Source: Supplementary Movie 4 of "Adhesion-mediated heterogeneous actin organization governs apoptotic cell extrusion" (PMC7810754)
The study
The authors use a UV laser to trigger apoptosis in single cells of MDCK (dog kidney epithelial) monolayers, film how the neighbouring cells respond, and test what cell-cell and cell-substrate adhesion contribute to removal of the dying cell.

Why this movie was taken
It belongs to experiments in which the monolayer grows on a fibronectin-coated surface printed with circular patches that cells cannot adhere to, to limit crawling of the neighbours under the dying cell. Here the patch is 30 µm in diameter, and the cell in the middle of it was targeted with the laser. The patch edge is not drawn in the frames seen. The cells are wild type for adhesion proteins, stably express mCherry-E-cadherin (right, red; cell-cell junctions) and were transfected with GFP-actin (left, green; actin), so green brightness may differ between cells. Both panels show the same field as a confocal maximum projection from the basal plane to 2 µm above it. The clock is hours:minutes, 00:00 to 05:54, about 6 min per frame. Scale bar 10 µm.

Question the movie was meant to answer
How do actin and E-cadherin in and around the dying cell change over time when the substrate beneath it is non-adhesive, and what becomes of that cell and the space it occupies?

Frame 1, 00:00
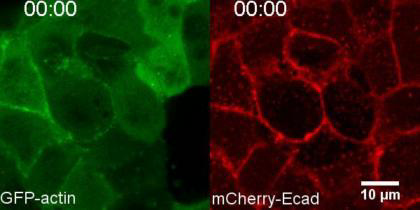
An MDCK monolayer is a sealed epithelial sheet. E-cadherin joins neighbours at their junctions and couples through catenins to cortical actin, so tension passes from cell to cell, while integrins normally anchor each cell to fibronectin. In other work, neighbours remove an apoptotic cell in two ways: they crawl beneath it with actin-rich lamellipodia, or they tighten a multicellular actomyosin cable around it like a purse string. Crawling needs something to grip, so the 30 µm non-adhesive patch, wide enough to underlie more than one of these cells, should hinder it and test how far the cable and junctions can manage alone.

For now the sheet is intact. mCherry-E-cadherin forms largely continuous outlines around the central cells, with puncta in many cells that are probably vesicles. GFP-actin is mostly diffuse with thin cortical lines; no thick ring encloses any cell, and no cell has clearly shrunk or blebbed, so neither extrusion nor death is evident. The two central cells and one above have smooth, convex borders unlike their angular neighbours, perhaps because they adhere weakly over the patch. I cannot yet tell which is the target. The region lacking GFP-actin is not a hole: E-cadherin junctions cross there, so those cells simply express little or no GFP-actin.

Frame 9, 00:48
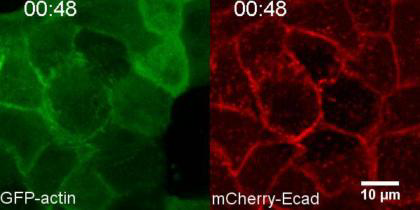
The left central cell starts to change from about 00:42, while its borders show only a brief pulse of actin and no growing cable. GFP-actin was densest along its left flank from the start; it brightens there and under the lower edge at 00:24–00:30, then the flank returns to its earlier level by 00:36. Fine fibres remain alongside the lower edge. The pulse could be a short contraction by neighbours or by the cell's own cortex, which the projection cannot separate.

From 00:42 both markers rise inside this cell, the diffuse mCherry by roughly 70% at 00:48, and its footprint starts to tighten, from about 260 to 230 µm². Either its cytoplasm is condensing in the basal slab or thin neighbour protrusions are sliding beneath it. It is now the likeliest target, though no blebbing or fragmentation confirms death.

E-cadherin still outlines it, so neighbours remain attached. The right central cell spreads from an oval into a polygon, and its contact with the cell above becomes ragged by 00:48, probably through shifting tension or junction turnover. That shape change weakens my suggestion that smooth, convex borders simply marked poor adhesion over the patch.

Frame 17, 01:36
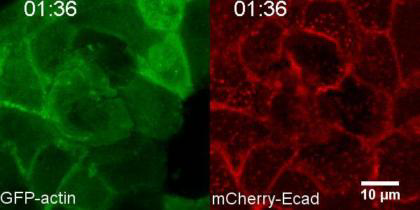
The left central cell is squeezed and then loses its junctional outline, which makes it a stronger candidate for the dying target. By 00:54–01:00 it has narrowed from about 18–19 to 15–16 µm while mCherry-E-cadherin still encloses it. At 01:06 GFP-actin lines every side, thin on most and bundled into dense parallel fibres on the left. This is probably an uneven contractile belt, an early purse string pulling through intact junctions.

From 01:12 to 01:18 the outline narrows further to about 14 µm, buckles, then breaks up, as diffuse mCherry inside the cell keeps rising. By 01:36 most of that border is diffuse or patchy, whereas junctions between surrounding cells largely persist. Selective loss fits apoptosis, in which caspase activity is known to dismantle cadherin–catenin junctions (in fly embryos, PMC2657781), but junctions lifting out of the basal slab could look similar.

The flank bundle becomes less distinct as the border fails, so the belt does not mature. Instead, a broad, sharp-edged actin zone surrounds a darker core and bulges toward the right and lower neighbours by 01:36. It may be blebbing or spreading of the target, or neighbouring lamellipodia overlapping it. The space has not closed.

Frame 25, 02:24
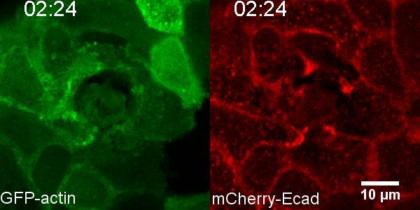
The neighbours first extend into the dying cell's territory, then abruptly lose that ground, and a gap opens around a rounded body. By 01:54 a straight E-cadherin border crosses the lower part of this territory and lasts until 02:06, so two cells meet there in the basal slab. A smooth, featureless actin sheet fills the lower-right part up to that border. This favours my earlier reading that the broad actin zone was overlapping neighbour lamellipodia.

Between 02:06 and 02:18 the contact parts, its remaining ends become bright caps, and the smooth sheet balls up into a small lump that has almost gone by 02:24. The gap opens first on the side of the cell above, by 02:12, and by 02:24 a dark crescent, low in both markers, separates a round body from its surroundings. That body, probably the dying cell, has no junctional E-cadherin outline but carries diffuse mCherry. The neighbours probably recoiled because their protrusions could not grip the patch while cortical tension pulled them back.

GFP-actin now concentrates in patches along the left and lower-left rim, and E-cadherin in foci around the gap (two arrowed at 02:18). This could be early cable assembly anchored at neighbour–neighbour junctions, but the actin is uneven and closure has not begun.

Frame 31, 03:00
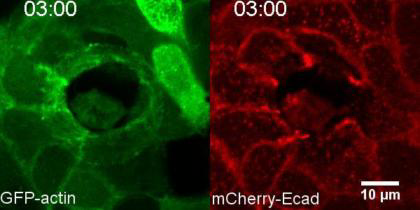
The neighbours are now organising a multicellular actin cable around the dying cell, but the gap is widening rather than closing. GFP-actin's left-sided patches join finer curved bundles above and to the right of the body, and by 03:00 these nearly encircle a smooth, rounded rim, a shape that suggests tension along it. The ring remains thickest on the left, partly perhaps because of uneven GFP-actin expression.

mCherry-E-cadherin is concentrated in five foci, arrowed at 02:36, where neighbour–neighbour junctions meet the gap. They persist and some sharpen; the left one coincides with dense actin. They probably couple each cell's bundle to the next, strengthening my earlier cable-anchor reading.

The opening grows from roughly 14 to 20 µm across, so outward pull from the sheet probably still outweighs the cable. Beyond the ring, small actin puncta above and a beaded arc below and to the right, clear by 02:48, lie on a circle about 32 µm across. That is close to the patch's size, so they are probably adhesions just outside its edge, where the neighbours can grip and be held back. The dying cell's body is still in the basal slab, at one side of the gap, so extrusion is incomplete.

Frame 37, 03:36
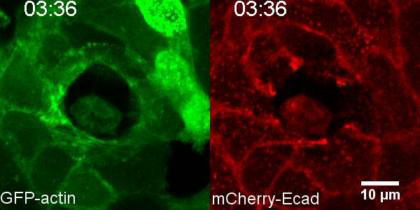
The tug-of-war between the cable and the surrounding sheet appears to turn: the opening stops growing and its upper-right side starts to move in. The gap widens to about 23 µm around 03:12, as GFP-actin arcs form their most complete ring, then narrows to about 20 µm by 03:36, so there is little net closure since 03:00. The E-cadherin focus at the upper right moves inward by about 4 µm, as expected if cable tension is pulling the junction ends in.

The neighbours also redistribute along the rim. The lower E-cadherin contact lengthens into a straight line tangential to the gap, and its tip shifts toward the lower-right focus, roughly halving that neighbour's share of the edge. This probably reflects uneven contraction between anchors. Actin stays dense on the left but is fainter on the right by 03:36, so simple cable thickening does not explain the inward movement; a neighbour protrusion there may contribute.

The dying cell's body neither shrinks nor leaves the basal slab.

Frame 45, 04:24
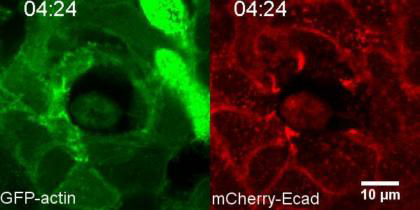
The neighbours rebuild the lower part of the ring and close in for about half an hour, but they do not keep the gain. The long tangential E-cadherin contact below the dying cell brightens and shortens at 03:42, and by 03:54 it has collapsed leftward by about 6 µm into a compact wedge on the rim, continuous with a radial junction below. GFP-actin collects in puncta along that junction and at 04:06 briefly rings a pocket about 5 µm wide there. Probably the lower-right neighbour's bundle slackened or its edge advanced while the other neighbour pulled harder, compacting E-cadherin at the anchor. This reverses the redistribution in my last note, so shares of the rim fluctuate rather than shrink steadily.

The opening's area falls by about 15% by 03:54–04:06, mostly as the lower edge advances about 2 µm, then recovers roughly half of that by 04:24. The other foci persist, and the uppermost sharpens into a thin radial streak, as expected of junction ends under tension. Rim actin becomes patchier on the right, so the purse string probably contracts and relaxes, as cables around non-adhesive gaps do in keratinocytes (PMC4309897). The dying cell's body looks slightly rounder, but it still sits in the basal slab.

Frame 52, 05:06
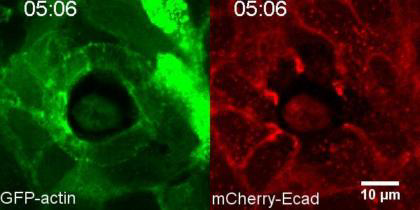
The rim first slackens and then draws in again, while neighbours exchange places on it, so the gap fluctuates instead of closing. By 04:42 the lower edge has retreated by about 2–3 µm and the opening is as large as at its earlier widest, about 320 µm²; by 05:06 it has shrunk back to about 280 µm². The retreat frees the dying cell's body, which had touched the lower-left rim: a dark halo now surrounds it completely, so no contact with neighbours remains visible in this slab.

Below and left of the body, two E-cadherin foci converge after 04:36 and merge into one vertex by 04:54–05:06, so the neighbour between them loses most or all of its share of the edge. The cell beneath moves up into the rim, bounded by a newly curved junction; GFP-actin outlines it at 05:00. This resembles intercalation, probably driven by uneven contraction between anchors.

The two right-hand foci each move inward by about 2 µm, and the right rim sharpens into a fine actin line. The outer actin puncta have meanwhile stayed in place on their circle about 32 µm across while the rim moved, as expected of adhesions at the patch edge that tether the unsupported neighbours outward. The body is otherwise unchanged and still basal.

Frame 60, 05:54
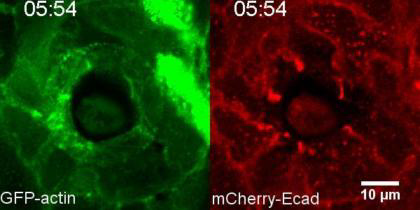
The neighbours still hold the dying cell within a tensed rim, and they end the recording without extruding it or closing over its space. The opening shrinks by a few per cent until about 05:42, then loosens again, so at 05:54 it is still about 17–18 µm wide and as large as at 05:06.

The cell below completes its move to the rim: by 05:12 its curved E-cadherin border parts, and by 05:24 the right-hand end is a separate focus at the lower edge, leaving a free edge between this focus and the lower-left vertex. From 05:30 that vertex fragments into puncta, and its upper junction straightens into a beaded row, with GFP-actin clumps in the matching position. Uneven pulling is probably remodelling this junction, although E-cadherin endocytosis could also contribute. The left focus rounds up and the upper-right one becomes a streak, so anchors persist while rim actin stays discontinuous.

The dying cell's body remains in the basal slab, unchanged in size. With little grip on the patch, the cable seems able to hold and reshape the opening, but not close it within six hours.

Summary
An epithelial sheet removes a dying cell by combining neighbour crawling, which needs integrin grip, with an actomyosin cable that E-cadherin junctions link from cell to cell. Here the sheet is intact at 00:00. The left central cell begins to tighten from about 00:42 and narrows to about 15–16 µm by 01:00, with its E-cadherin border intact and actin lining all its sides by 01:06, thickest on the left. That border breaks up from 01:12 to 01:36 while most surrounding junctions persist. Neighbours probably spread into its territory, meeting at a new junction by 01:54. That contact parts between 02:06 and 02:18, and a gap opens around a rounded body. By 03:00 actin bundles nearly encircle the gap, with E-cadherin concentrated in foci where neighbour junctions reach it. The opening widens to about 23 µm near 03:12, then fluctuates: it shrinks until about 04:00, reopens to its largest area by 04:42, and shrinks again by 05:12. Neighbours exchange rim positions from 03:42 to 05:24. At 05:54 the opening is about 17–18 µm wide and the body remains. The cable probably holds tension but lacks enough grip or contractile advantage to close the gap; MDCK cells also close 100 µm non-adhesive gaps poorly (PMC4309897).

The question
The movie answers this partly. It clearly shows the cell narrowing inside intact junctions (01:00), losing its E-cadherin outline (01:36), then neighbours assembling an uneven, nearly complete actin ring with E-cadherin concentrated at its junctional anchors (03:00). The ring later becomes patchier while the anchors remodel but largely persist (04:24, 05:54). Over the non-adhesive area, the space widens, pulses and stays open, with the presumed dying cell still in the basal slab at 05:54. Eventual extrusion is unknown. Because only the lowest 2 µm was imaged, closure higher up cannot be excluded. Death lacks a marker, the patch edge is undrawn, and without an adhesive control here, the patch's causal role remains inference.

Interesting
1. The neighbours advance, then lose ground within about 12 min (02:06–02:18). Their new junction may fail under tension because protrusions lack grip beneath. Confidence in the retraction is high, in the cause moderate. Traction microscopy with myosin inhibition, or patches of different sizes, could test this.

2. Actin puncta form a partial circle about 32 µm across outside the rim, clear from 02:48 and fixed in place to 05:54 while the rim moves. They are probably adhesions at the patch edge that tether neighbours and oppose the cable. Confidence in the position is high, in the tethering moderate. Imaging paxillin with labelled fibronectin, then laser-cutting the tethers, would show whether the gap then closes faster.

3. Diffuse mCherry rises inside the target from 00:42, before its outline fails; the rounded body carries it when the gap opens at 02:24 and more strongly later, while its GFP-actin falls by about a third by 05:54. It may hold cleaved or internalised E-cadherin. Confidence in the signal is high, in this meaning low, because rounding, overlapping neighbours early on or autofluorescence could contribute. Caspase inhibition, a cleavage-resistant E-cadherin and unlabelled dying cells would separate these.

